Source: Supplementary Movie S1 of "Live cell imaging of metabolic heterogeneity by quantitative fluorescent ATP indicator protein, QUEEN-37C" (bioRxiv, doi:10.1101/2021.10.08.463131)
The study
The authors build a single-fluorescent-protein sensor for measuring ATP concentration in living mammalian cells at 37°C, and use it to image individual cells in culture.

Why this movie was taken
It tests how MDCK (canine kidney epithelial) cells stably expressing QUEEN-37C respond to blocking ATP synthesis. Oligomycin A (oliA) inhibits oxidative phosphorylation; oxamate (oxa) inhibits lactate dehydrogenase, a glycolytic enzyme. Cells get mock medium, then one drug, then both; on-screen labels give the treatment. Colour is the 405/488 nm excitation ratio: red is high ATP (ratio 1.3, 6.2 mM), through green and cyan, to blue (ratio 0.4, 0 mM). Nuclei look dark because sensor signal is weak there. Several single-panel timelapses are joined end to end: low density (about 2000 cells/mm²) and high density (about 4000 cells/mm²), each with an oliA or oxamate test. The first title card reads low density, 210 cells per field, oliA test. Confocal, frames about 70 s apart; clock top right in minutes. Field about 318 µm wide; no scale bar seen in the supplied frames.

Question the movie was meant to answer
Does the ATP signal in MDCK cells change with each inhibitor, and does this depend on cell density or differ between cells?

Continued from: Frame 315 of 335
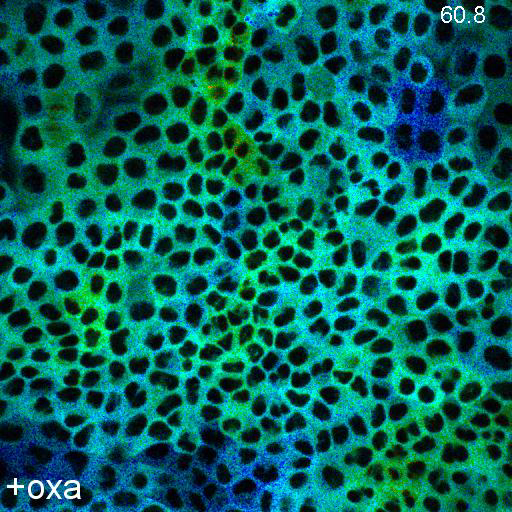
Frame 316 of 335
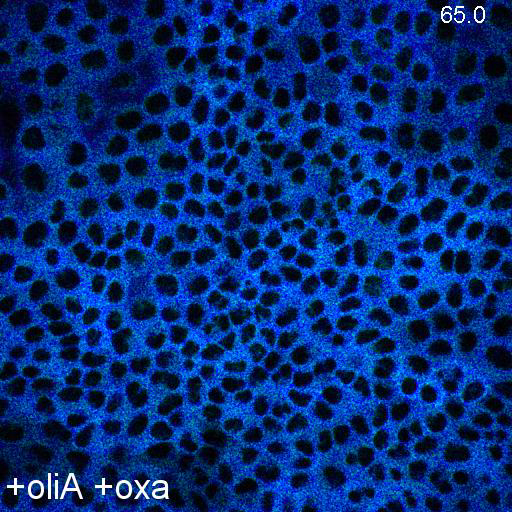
Oligomycin removes the ATP that oxamate had spared, so mitochondrial ATP synthase was supporting most of this crowded sheet's reduced pool. Between 60.8 and 65.0 min, cytoplasm at about 0.5 to 0.75 falls to roughly 0.37 to 0.44, and the higher groups fall furthest, erasing the patchwork. This confirms the prediction left open under oxamate. The drop is larger than in the sparse sheet because more ATP remained to lose, consistent with crowding giving mitochondria a larger role.

The depleted patch with four nuclei no longer stands out and falls no further, staying at about 0.39, so it probably had almost no mitochondrial output left, or high demand, although the floor could hide a small loss.

No cells hold out here as they did when oxamate came second. Oxamate alone took several minutes to act in this sheet, so that earlier delay fits slow failure of glycolysis, and it has already run its course here; a medium change alone evidently does not sustain ATP once oxamate has acted. Positions and sensor persist, so this is not lysis. The second mitotic cell, now equally depleted, still carries its single chromosome plate.

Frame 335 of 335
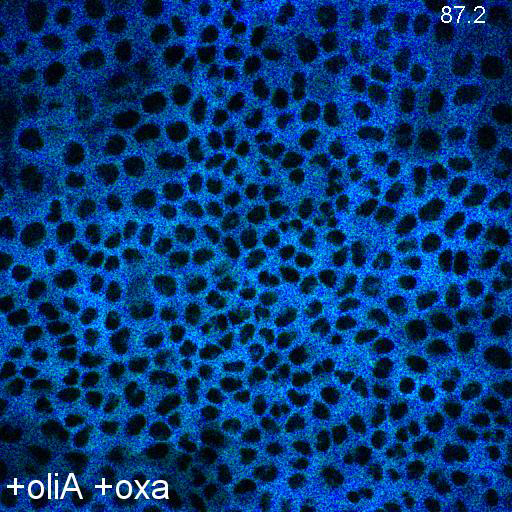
With both routes blocked, the crowded sheet stays energetically exhausted through 87.2 min, and neither its patchwork nor any cell's resting ratio returns. Its ratio creeps up only from about 0.40 to 0.44, mostly in the first 12 to 15 min, in bright and dim cytoplasm alike. All four cultures show a similar slow creep after both drugs, so a pH shift, sensor bleaching or background is more likely than recovery. Nuclei keep their places and the sensor stays inside cells, arguing against widespread lysis.

Mitosis stops with the ATP. The second mitotic cell keeps a single chromosome plate from 65.0 to 87.2 min and never separates it, whereas its neighbour, at ratio about 0.7, went from plate to two cells within 12 min under oxamate alone. That earlier pair keeps bar-like chromatin without re-forming full nuclei.

Together, the four tests show similar resting ATP at both densities but different supply. Sparse cells depend mainly on LDH-supported glycolysis; crowding appears to give mitochondria a larger, cell-to-cell variable role. With one culture per condition here, density remains a probable cause rather than a proven one.

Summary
MDCK cells refill one ATP pool by two routes, mitochondrial ATP synthase and LDH-supported glycolysis. At rest all four cultures held similar ATP, ratio about 1.0 to 1.2 (roughly 3 to 5 mM), and mock medium caused no lasting loss.

The sparse sheet kept its ATP under oligomycin to 60.8 min, then collapsed to about 0.42 by 65.0 min once oxamate joined. In the other sparse culture, oxamate alone lowered most cytoplasm to about 0.45 to 0.57 by 34.0 min; oligomycin removed the small remainder by 60.3 min.

In the crowded sheet, oligomycin alone depleted patches of cells to a graded extent by 38.7 min, and some partly recovered by 60.8 min. With oxamate added, many of those patches held out at 65.0 min but fell within 1 to 3 min. In the other crowded culture, oxamate acted over about 5 min and left uneven, higher ATP (median about 0.6 to 0.65), which oligomycin removed by 65.0 min.

Every culture stayed near the sensor's floor to 87.2 min without widespread lysis. Glycolysis thus dominates supply, with a larger, variable mitochondrial share when crowded. Cells in mitosis finished dividing with reduced ATP but stalled when it was nearly gone.

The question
The movie answers largely. It clearly shows that each inhibitor can lower ATP, depending on context. Oxamate lowers it in both cultures where it comes first (frames 144, 315). Oligomycin alone spares the sparse sheet (45) but depletes patches of the crowded one (213), and after oxamate it removes residual ATP at both densities (145, 316). Cells differ most clearly in frames 213, 233 and 315; before oligomycin, resting ratio did not predict which cells would fall, and local packing predicted it only weakly.

Density is a probable cause, with one culture per condition here. The study's companion fields, from 112 to 611 cells per field, point the same way: oxamate alone left a median ratio near 0.5 at 197 cells but about 0.8 at 316 to 385 and above 0.9 in denser fields, while oligomycin created patches only from about 300 cells upward. The trend is not perfect, since the sparsest oxamate field kept about 0.67. No pH control is shown, and the sensor's floor hides differences after both drugs.

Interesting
Mitosis seems to have an ATP threshold. In the sparse culture a cell separated its chromosomes just as oxamate dropped its ratio to about 0.46, then stalled with two plates 12 µm apart and never cleaved by 87.2 min (frames 125 to 168). In the crowded culture, at ratio about 0.7 under oxamate, one cell went from plate to two cells in 12 min (296 to 306) and another entered mitosis, only to hold its plate for 22 min once oligomycin removed the rest (316 to 335). The events are clear, but there are three cells. Chromatin-labelled cells with graded oxamate and a pH control would test whether ATP itself sets the limit.

Oligomycin-sensitive cells partly recover, then outlast most neighbours briefly after oxamate (213, 233, 252). The reversal is firm; its cause is a guess: slower glycolysis that takes longer to exhaust NAD+, glycolysis raised through AMPK, or slower oxamate entry. NADH and lactate reporters, with AMPK inhibition, would separate these.

Metabolic patches end abruptly between neighbours, including a patch with four nuclei that oxamate alone emptied at once (213, 315). ATP evidently does not equalise across those borders. Related cells may inherit a metabolic state, or the four nuclei may share one cytoplasm. Membrane labelling and clone tracking before drug treatment, with and without gap-junction blockers, would decide.

